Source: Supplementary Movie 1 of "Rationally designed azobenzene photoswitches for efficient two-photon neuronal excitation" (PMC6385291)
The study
The authors make light-switchable glutamate ligands that attach to an engineered glutamate receptor channel (GluK2-L439C, "LiGluR"), and compare their control by ordinary one-photon light and by two-photon near-infrared light in cultured cells, rat brain slices and C. elegans.

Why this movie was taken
It is the recording for MAG, the first-generation ligand used for comparison. Cultured HEK293 (tsA201) cells co-express GluK2-L439C and the calcium sensor R-GECO1 (brighter when calcium rises), and were incubated with MAG, then with Concanavalin A to block receptor desensitization. The protocol has two scans at 405 nm (one-photon) and then two at 780 nm (two-photon), both intended to open the channels, each followed by a 514 nm scan intended to close them. Per the Methods, imaging was every 4 s, with illumination and intervening periods of about 1 min each. Single panel; the colours appear to be a false-colour intensity scale (dark blue low, white high; not stated). No clock, scale bar or stimulus labels are visible in the first and last frames.

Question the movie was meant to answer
Does R-GECO1 signal change in these cells during the recording, and if so when, in which cells and by how much?

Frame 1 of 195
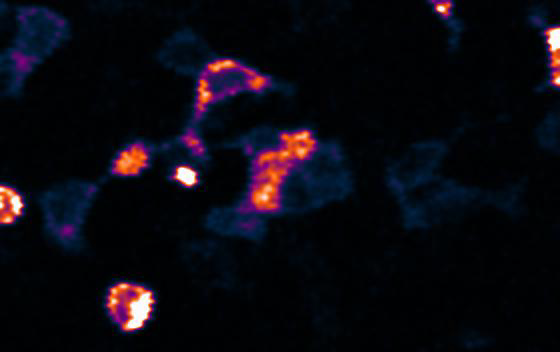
These HEK cells have been given a light-operated calcium entry route. GluK2-L439C sits in the plasma membrane, and MAG bonds to the cysteine introduced in its ligand-binding domain. MAG carries its glutamate on an azobenzene arm: in the relaxed trans form the glutamate should not reach its binding pocket, while 405 nm light bends the arm to cis, so the glutamate can bind and open the channel. Sodium and some calcium then enter, and calcium-bound R-GECO1 brightens. Light at 514 nm should return MAG to trans, letting pumps and exchangers clear the calcium. Concanavalin A keeps the receptors from desensitizing, so an open channel can keep conducting. The experiment asks whether two-photon 780 nm light can do the same job.

The cells are probably at rest with channels closed, although one frame cannot prove it. Many spread cells are barely visible, whereas an arched cell and an elongated central one are much brighter, the arched cell mostly around a dim interior that is probably its nucleus. R-GECO1 intensity mixes expression with calcium, so these differences do not rank calcium levels. The compact, rounded, very bright cells may be stressed and calcium-loaded, or simply strong expressers; where their signal is saturated, a further rise would be hidden. The dim cells have the most room to report one.

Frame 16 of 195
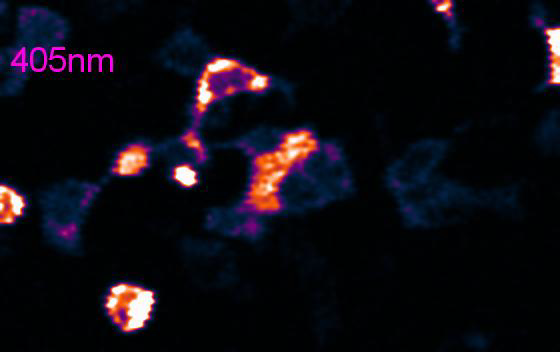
The cells have probably begun to take up calcium through the first LiGluR channels opened by 405 nm light. Before the light most cells held a steady R-GECO1 level, but the arched cell and its presumed nucleus rose by roughly 15% around frames 6-9 and then held, so at least one cell was not strictly at rest. At frame 16, the first labelled 405 nm, the arched cell, the elongated central cell, the small oval cell and the large rounded cell all brighten together, within one roughly 4 s interval. The arched cell gains most, about 40% on the display scale, and its dim interior rises too, as expected if calcium spreads into the nucleus.

The dim spread cells also respond, rising by about a quarter to a third from a low level, so their faintness reflects little sensor rather than silence. The compact cell brightens at its unsaturated edge.

So prompt and shared a rise could also come from the light itself: purified R-GECO1 brightens after 405 nm light whether or not it holds calcium (PMC3586699). A continued climb during the scan, outlasting it until 514 nm light, would favour calcium entry.

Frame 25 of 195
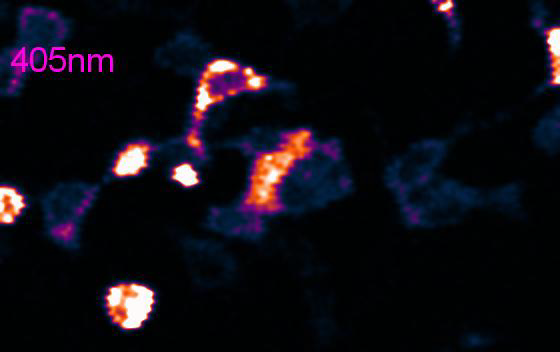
The cells now diverge under continuing 405 nm light, as expected if each balances its own calcium influx against its own extrusion. The oval cell climbs for another two or three images and then stays near saturation, the large rounded cell peaks around frame 21 and slips slightly, and the compact cell keeps gaining saturated area, so both saturated-looking cells can be partly scored. The arched cell reaches its plateau by frame 17 and holds, while its thin process fills more slowly to about frame 23. The elongated cell peaks by frames 17-19 and then sags by nearly a tenth.

The dim spread cells continue upward, those to the left and right standing roughly half again or more above their starting level by frame 25. The response is therefore shared by most cells, not confined to the bright ones.

A plateau with channels open would mean pumps and exchangers now match entry, probably with MAG near its steady cis fraction. Climbs that last several images and differ between cells favour calcium entry over an instantaneous light effect on the sensor, though part of the first step could still be optical. Reversal under 514 nm light is still the missing test.

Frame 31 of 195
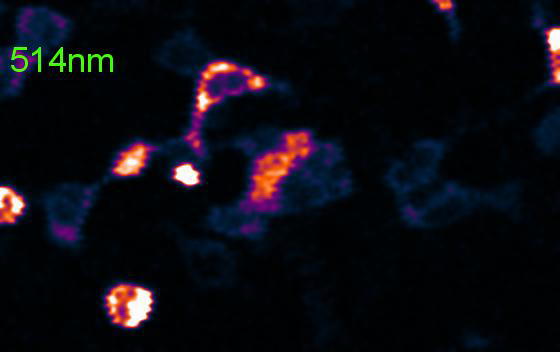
The calcium-loaded cells probably begin to recover as 514 nm light returns MAG to trans, pulling glutamate from its pocket so that LiGluR closes and extrusion outpaces entry. Through frame 30, still under 405 nm, the arched, elongated and oval cells hold or slip only slightly. Then, in frame 31, the first labelled 514 nm, R-GECO1 drops in the arched cell and its process, the elongated cell, the oval cell and the large rounded cell, by roughly 15-25% within one interval. The dim spread cells drop as well, losing about half of their 405 nm gain or more, while the compact cell only edges down.

This is the reversal the hypothesis needed, but a drop shared by so many cells within one roughly 4 s step could also include sensor photoactivation ending with the 405 nm light; in purified R-GECO1 that state decays with a half-life under 1 s (PMC3586699). Because 514 nm follows directly, the movie offers no interval to show whether the signal outlasts 405 nm. A continued, cell-specific decline over the next images would favour calcium clearance; an immediate new plateau would favour the optical effect.

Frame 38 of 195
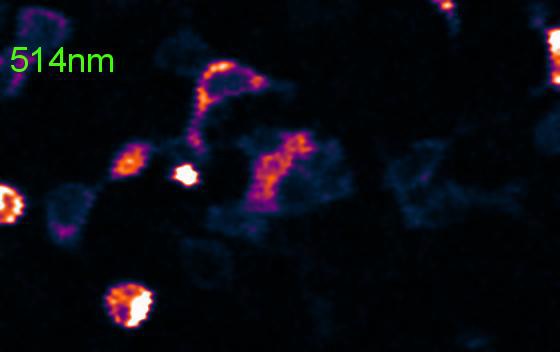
The cells probably continue to clear calcium as 514 nm light holds most MAG in trans and LiGluR shut, leaving pumps and exchangers to work against little new entry. After the first step down, R-GECO1 does not settle at once: over about 28 s (at the stated interval) the oval cell loses its near-saturated core, the arched cell dims steadily in its rim and presumed nucleus, and the elongated cell fades more slowly along its length. The large rounded cell and the dim spread cells return to near their starting levels and the compact cell slips a little.

The elongated and arched cells, however, fall below where they began, the elongated one by about a third. Some channels may have been open at the start, with part of the MAG already cis, and closed only now; bleaching of the sensor could do the same.

A tail lasting tens of seconds favours clearance over sensor photoactivation, which relaxes within about a second in purified R-GECO1 (PMC3586699). It does not exclude bleaching, which a renewed rise under the second 405 nm scan would argue against as the sole cause.

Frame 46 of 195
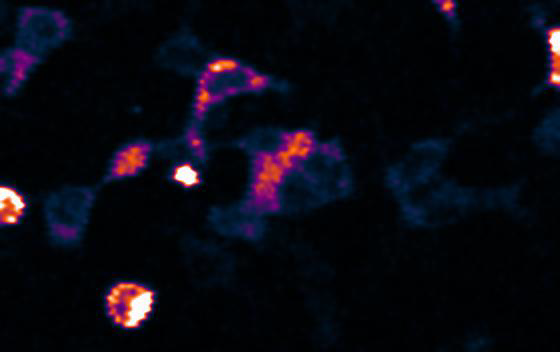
The cells have probably reached a new low-calcium balance, with most MAG back in trans, LiGluR largely shut, and extrusion now matching the remaining leak. The decline runs out over about 32 s (at the stated interval): the oval cell loses roughly a quarter more of its R-GECO1 signal, mostly by frame 43, and the arched and elongated cells settle after a further small fall. All three now sit well below their starting level, whereas the large rounded cell is about where it began and the compact cell is still edging down. The dim spread cells show no further clear change.

The 514 nm label disappears at frame 46, and no cell visibly rebounds or drops in that first image. That is expected if channels stay closed, since trans-MAG is the stable form, but the test is weak because R-GECO1 is itself imaged with 514 nm light, the closing wavelength. The flattening weakens steady bleaching as the main cause of the earlier fall.

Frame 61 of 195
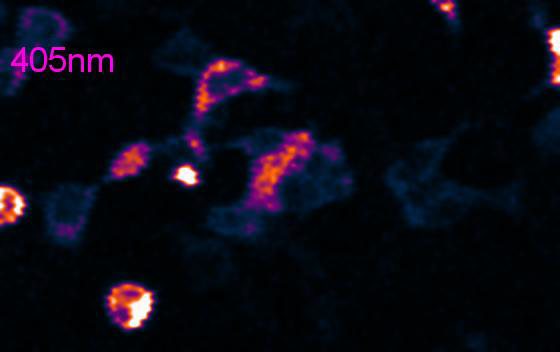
The cells hold their low-calcium balance between scans, which suggests that LiGluR stays shut with MAG in trans. For about a minute after the 514 nm scan (at the stated interval), the arched, elongated, oval and large rounded cells show only flicker in R-GECO1, and none climbs back toward its 405 nm plateau. This interval is not dark: each image is taken with 514 nm light, which favours trans-MAG and may help to keep the channels closed. It does show that imaging alone does not open them.

The second 405 nm scan is first labelled at frame 61, and no scorable cell has clearly brightened in that image, unlike the prompt rise in the first labelled image of the first scan. Calcium may need longer to accumulate this time, but the label could also mark the very start of illumination, so one image cannot exclude sensor photoactivation. The label covers part of the dim cells at the edge, making them unreliable to score.

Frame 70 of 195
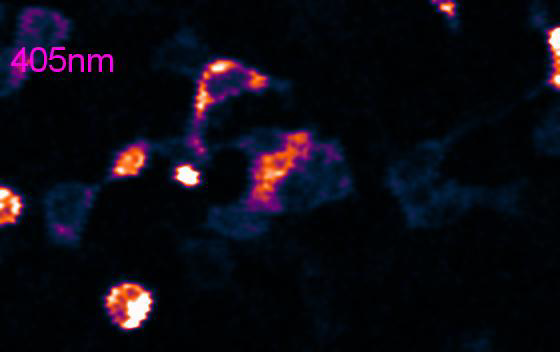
The cells probably admit calcium again as 405 nm light returns MAG to cis and reopens LiGluR, but more weakly than in the first scan. The arched and oval cells respond together at frame 62, one interval after the label appears, each R-GECO1 signal rising by about a quarter or more. The arched cell then holds a little above that, while the oval cell climbs further to frame 70 and gains small near-saturated spots, short of the sustained near-saturation of the first scan. The elongated cell rises by roughly 15% and the large rounded cell by under 10%; the presumed nucleus of the arched cell rises slightly, and of the dim spread cells only the one beside the elongated cell looks brighter.

This renewed rise rules out bleaching alone as the cause of the earlier fall and fits reversible gating. The smaller response was foreshadowed by a lower baseline in the arched, elongated and oval cells. Fewer working channels, stronger extrusion or some sensor loss could explain it; the movie cannot separate them.

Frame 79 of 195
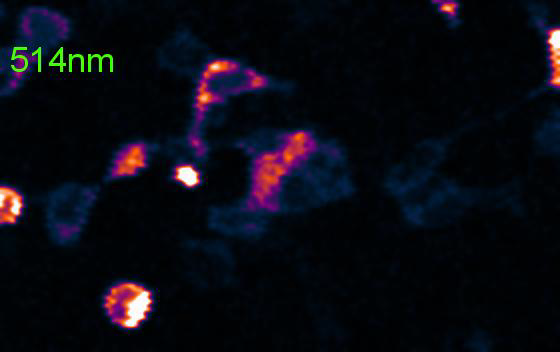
The cells are probably starting a second calcium recovery as 514 nm light returns MAG to trans and LiGluR closes, leaving extrusion to outpace entry. Until frame 75, under 405 nm light, the arched cell holds its R-GECO1 plateau, and the oval cell stays clearly raised although its small near-saturated spots come and go.

In frame 76, the first labelled 514 nm, the arched and oval cell bodies scarcely fall, while the arched cell's thin process drops promptly and the left dim cell edges down. By frame 79, about 12 s later at the stated interval, the arched cell has lost nearly a fifth of its signal, the oval cell has faded by a similar amount, and the elongated cell and the large rounded cell have dimmed by roughly a tenth or less.

This staggered fall, unlike the prompt shared step at frame 31, fits gradual calcium clearance, with the process emptying first perhaps because it has more membrane for its volume. Photoactivated R-GECO1 relaxes within about a second in purified form (PMC3586699), too fast to account for the lag, though the smaller rise makes any optical step harder to detect.

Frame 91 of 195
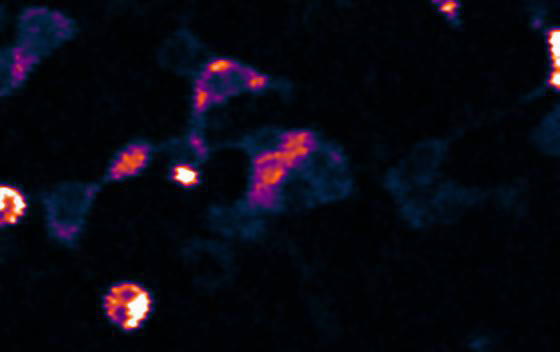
The cells probably finish clearing the second, smaller calcium load and settle again near a low balance, with MAG mostly trans and LiGluR shut. Over about 48 s at the stated interval, R-GECO1 falls by roughly another fifth in the arched cell's rim and presumed nucleus, mostly by frame 82, then levels. The large rounded cell falls by about 15% to frame 86 and recovers a little, the elongated cell loses roughly a tenth, chiefly toward its lower end, and the compact cell drifts down. The arched cell's process fades only a little further after its earlier drop. The oval cell is nearly level after frame 81, and the dim cell below the elongated one fades.

A decline that ends at different times in different cells fits each clearing its load at its own rate. The 514 nm label is gone by frame 91 with no rebound, as after the first cycle, although 514 nm imaging light still favours the closed state. Two matching cycles support reversible control; the 780 nm scans will be an informative comparison.

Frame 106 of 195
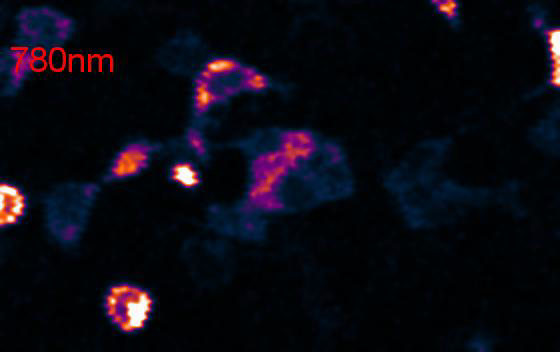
The cells have kept LiGluR largely shut through another interval between scans, and calcium entry under the first 780 nm scan is possible but not yet convincing. Until frame 105 the elongated and dim cells show little but flicker in R-GECO1 and the oval cell sags slightly. The arched cell creeps up by about 10% with no stimulus and the large rounded cell also regains a little, so a slow drift must be subtracted from any later rise.

Frame 106 is the first image labelled 780 nm. The arched cell, the oval cell's core and the dim cells beside and below the elongated one look stronger than in frame 105, but the elongated and large rounded cells have not brightened, and one image is close to flicker.

A slow or weak start would be plausible: MAG must absorb two near-infrared photons almost simultaneously, an event confined near the focal plane, and regular MAG is reported to be poorly suited to two-photon activation (PMC4735401). Cis-MAG would then build up on receptors gradually. A sustained rise in several cells would be needed to claim opening.

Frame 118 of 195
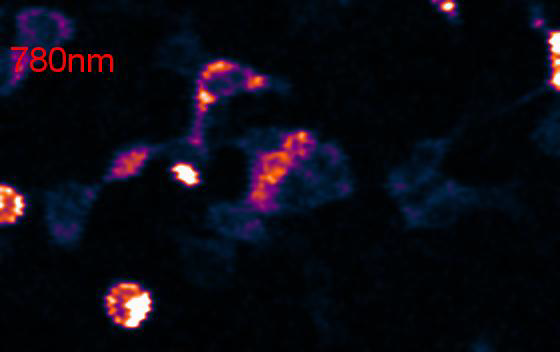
Several cells are now probably taking up calcium through LiGluR channels opened by two-photon switching of MAG, in a weak response that builds gradually. The elongated cell's R-GECO1 signal rises by about a quarter from frame 108 to about 111 and holds. The arched cell gains about as much by frames 110-112, its presumed nucleus rising with it, then slips from about frame 117, and the large rounded cell gains about a tenth by frame 112. The dim cells to the right, beside and below the elongated cell also brighten, by a third or more from a low level and across their whole area.

The rise takes some 20-30 s at the stated interval, unlike the one-image step at the first 405 nm scan. That suits slow build-up of cis-MAG and calcium, and is too gradual for sensor photoactivation following the light. In the arched, elongated and large rounded cells it is about as large as in the second 405 nm scan.

The response is not universal: the oval cell fades after about frame 111 and changes shape, the rounded cell at the left edge dims, and the left dim cell does not change. Two-photon excitation near the focal plane could favour some cells, but a focus shift could contribute. A shared fall under 514 nm light would strengthen the case.

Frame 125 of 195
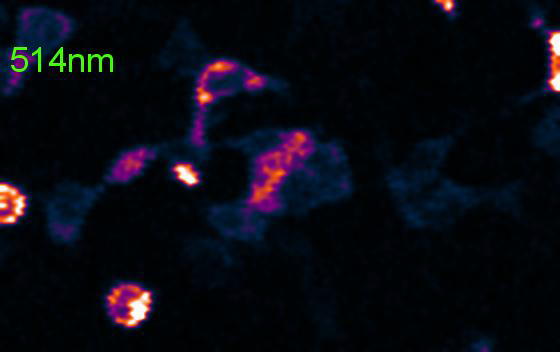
The cells are probably beginning to clear the calcium taken up under 780 nm as 514 nm light returns MAG to trans and closes LiGluR. In frame 121, the first labelled 514 nm, R-GECO1 drops in the dim cells to the right and slips in the elongated cell. By frame 125 the right dim cells have lost most of their 780 nm gain. The large rounded cell falls by about a fifth from frame 120, with the largest step at frame 125. The elongated cell dims by about a tenth and then partly recovers.

The arched cell also dims by about 15%, but its decline began around frame 117, still under 780 nm, so its early part cannot be credited to channel closure; extrusion catching up, a slow focus change or bleaching may contribute. The oval cell continues the slow fade that began under 780 nm, and its shape is changing.

Cells that rose under 780 nm thus fall together under 514 nm, which supports weak two-photon opening. The fall is much smaller than after the first 405 nm scan, in proportion to the smaller rise.

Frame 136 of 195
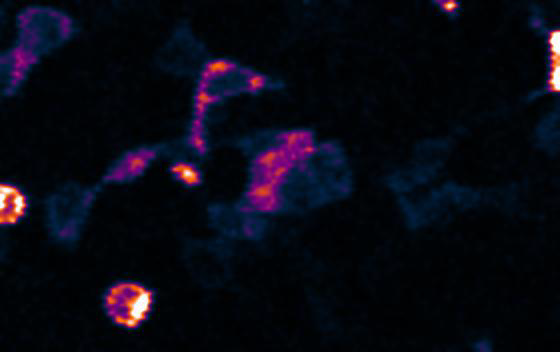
The cells probably finish clearing the calcium load left by the first 780 nm scan, with 514 nm light having returned MAG to trans and shut LiGluR. R-GECO1 in the arched cell's rim falls by another fifth, mostly by frame 127, and then levels at the lowest it has been. The large rounded cell stays down near the level reached at frame 125, and the right dim cells have settled near their level before the scan. The elongated cell follows later: its signal holds through frame 127, then drops by more than a tenth by about frame 131 and stays low.

The compact cell loses much of its saturated core, more than it had gained under 780 nm, so this decline is not simply reversal; it shrinks in outline as well. The cells at the left and right edges meanwhile sit above their 780 nm level, which argues against uniform bleaching but shows that shape, focus or separate calcium changes also act here. The 514 nm label is gone by frame 136, with no shared rebound.

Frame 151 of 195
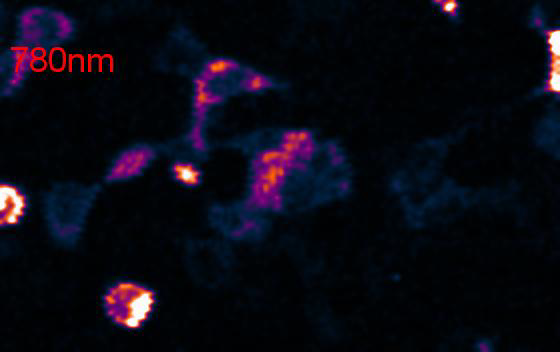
The cells hold their low-calcium balance through this second gap after two-photon stimulation, as expected if LiGluR stays shut with MAG in trans, the 514 nm imaging light favouring that state. Over about 56 s at the stated interval, R-GECO1 in the arched, oval and elongated cells only flickers, at levels well below where the recording began, and the right dim cells stay flat. The lower end of the arched cell's process fades slightly, probably a small shape or focus change. The compact cell fluctuates around a reduced level, and the large rounded cell creeps up slightly in the last few images before the scan.

The second 780 nm scan is first labelled at frame 151, leaving at most about one interval for two-photon switching. The arched, elongated, large rounded and compact cells all look slightly stronger than in frame 150, but each remains close to flicker. One image cannot show channel opening; the question is whether the slow shared rise of the first 780 nm scan repeats.

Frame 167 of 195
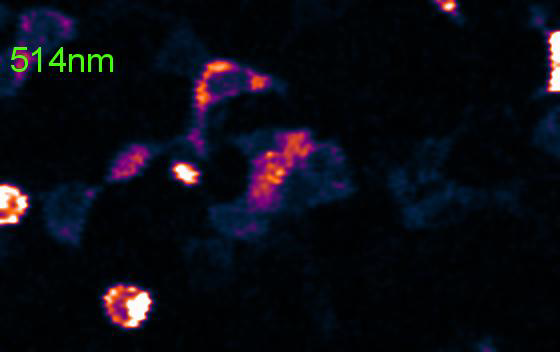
The cells probably admit a little calcium through LiGluR again during the second 780 nm scan, repeating the slow shared rise of the first. R-GECO1 in the arched cell's rim and presumed nucleus strengthens by about a third over some 30-40 s at the stated interval, and the large rounded cell gains about 15%, both building from about frames 153-155. The elongated and compact cells rise by a similar proportion but later and with more flicker. The oval cell gains slightly, unlike in the first 780 nm scan, and the right dim cells rise by about an eighth to a fifth. The process of the arched cell barely changes and the left dim cell does not respond.

Such a gradual build-up again suits slow accumulation of cis-MAG and of calcium, and its recurrence at the same point of the protocol makes a chance focus shift less likely.

By frame 167, the second image labelled 514 nm, the right dim cells are already down, but the arched, elongated, compact and large rounded cells are at or near their highest. Channel closure therefore has little visible effect on the brighter cells yet, as clearance also lagged after the second 405 nm scan.

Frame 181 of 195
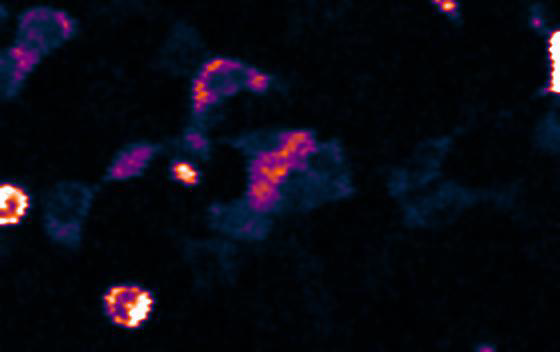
Most of the cells that rose under 780 nm now clear their calcium load under 514 nm light, consistent with MAG returning to trans and LiGluR closing. R-GECO1 in the arched cell falls by about a quarter from frame 167 to 173, the large rounded cell by about a fifth over the same 24 s or so at the stated interval, and the compact cell loses much of its regained saturated core by frame 174. The oval cell slides back by about frame 178. All end near their level before the 780 nm scan, so this is a reversal and not only a drift.

The elongated cell is the exception: its signal fluctuates but largely holds until it drops at frame 180, the last image labelled 514 nm, too late to tie firmly to channel closure. The arched cell's side tip and process also thin, which may partly be shape or focus.

The rounded cell at the left edge does the opposite and brightens sharply around frames 166-168, so not every change here follows MAG's state. The 514 nm label is gone by frame 181, with no shared rebound.

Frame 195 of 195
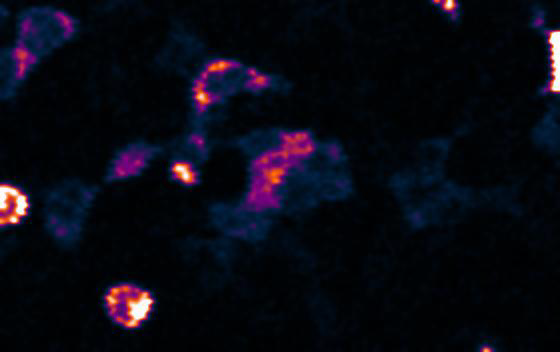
The cells end the recording at a low-calcium balance, as expected if LiGluR stays shut after the last 514 nm scan and extrusion matches any leak. Over about 56 s at the stated interval, R-GECO1 only flickers in the arched, elongated, oval, large rounded and dim cells. Single spots on the arched cell's rim brighten and fade, and its thinned process stays faint. The left-edge cell slides partly back from its late rise.

Across the movie, most cells brightened together under 405 nm light and dimmed under 514 nm, more weakly in the second cycle. Both 780 nm scans also gave a weak, gradual rise shared by the arched, elongated and large rounded cells and some dim ones, mostly reversed under 514 nm, although the elongated cell's second fall came late. This fits reversible MAG gating by one- and two-photon light, although no control here excludes a light effect on R-GECO1 or focus. Since the second 405 nm response was already small, the modest 780 nm rises may reflect a decline in receptors or sensor as much as inefficient two-photon switching; with no final 405 nm test, the movie cannot tell.

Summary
In these HEK cells, light controls calcium entry by moving MAG's tethered glutamate into or out of LiGluR's binding pocket. Cis-MAG should open the channel and trans-MAG close it, while pumps and exchangers clear the calcium reported by R-GECO1. Times assume 4 s per frame; the images themselves are taken with 514 nm light, so the gaps between scans are not dark.

Most cells were steady for the first minute, though the arched cell rose a little by itself. At about 1 min, under 405 nm, nearly all cells brightened within one interval, and the oval, compact and large rounded cells climbed further. At about 2 min, 514 nm light produced a shared drop, then a slower tail that flattened by about 3 min, leaving the arched, elongated and oval cells below their starting level. The second 405 nm scan, from about 4 min, gave a weaker rise, mainly in the oval and arched cells, reversed from about 5 min. The 780 nm scans, near 7 and 10 min, each gave a weak rise that built over 20-40 s in several cells and largely reversed under 514 nm. The recording ended at about 13 min without a further response.

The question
Yes, the signal changes in step with the protocol. Under the first 405 nm scan (frames 16-30) it rises, on the uncalibrated display scale, by about half in the arched and oval cells, about a third in the large rounded cell, 20-30% in the elongated cell and by half or more in the dim cells to either side; it falls from frame 31. The second cycle (frames 61-75, then 76-87) is smaller: about 40% in the oval cell, 25% in the arched, 15% or less in the others. Under 780 nm (frames 106-120 and 151-165), the arched cell gains roughly 20-35%, the elongated 10-25%, the large rounded 10-17%, and the right dim cells up to 40%, mostly lost after frames 121 and 166. The oval cell joins only in the second 780 nm scan, and the elongated cell's second fall is late. The false-colour scale and saturation make these figures rough, not calcium changes. The gradual 780 nm rises and slow falls outlast R-GECO1 photoactivation, whose half-life in purified protein is under 1 s (PMC3586699), but without receptor-free or MAG-free cells an optical or focus contribution cannot be excluded.

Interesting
First, onset speed differs: the first 405 nm scan gave much of its rise within one image, whereas 780 nm took 20 s or more. Two-photon switching may build up cis-MAG slowly. Part of the 405 nm step might be sensor photoactivation, but in the companion MAG2Pslow recording, with the same sensor and stated 405 nm power, the first scan gave a slow ramp in most cells with little or no step. Fairly sure of the timing, less of the cause; test with MAG-free cells and patch-clamp recording.

Second, cells rank differently by wavelength: the oval cell responded well to the second 405 nm scan but not to the first 780 nm scan, while the right dim cells did the reverse. Two-photon excitation confined to the focal plane could favour some cells, and movement or focus could mimic it. Moderately sure of the pattern; test with z-stacks and a calcium-insensitive reference protein.

Third, resting signals diverge: the arched, elongated and oval cells end well dimmer than at the start, the right dim cells end where they began, and the left and right edge cells end brighter. Uniform bleaching would not do this; closure of channels open at the start, slow calcium changes or cell movement could. Fairly sure of the divergence, not that it is calcium; test with ratiometric imaging.

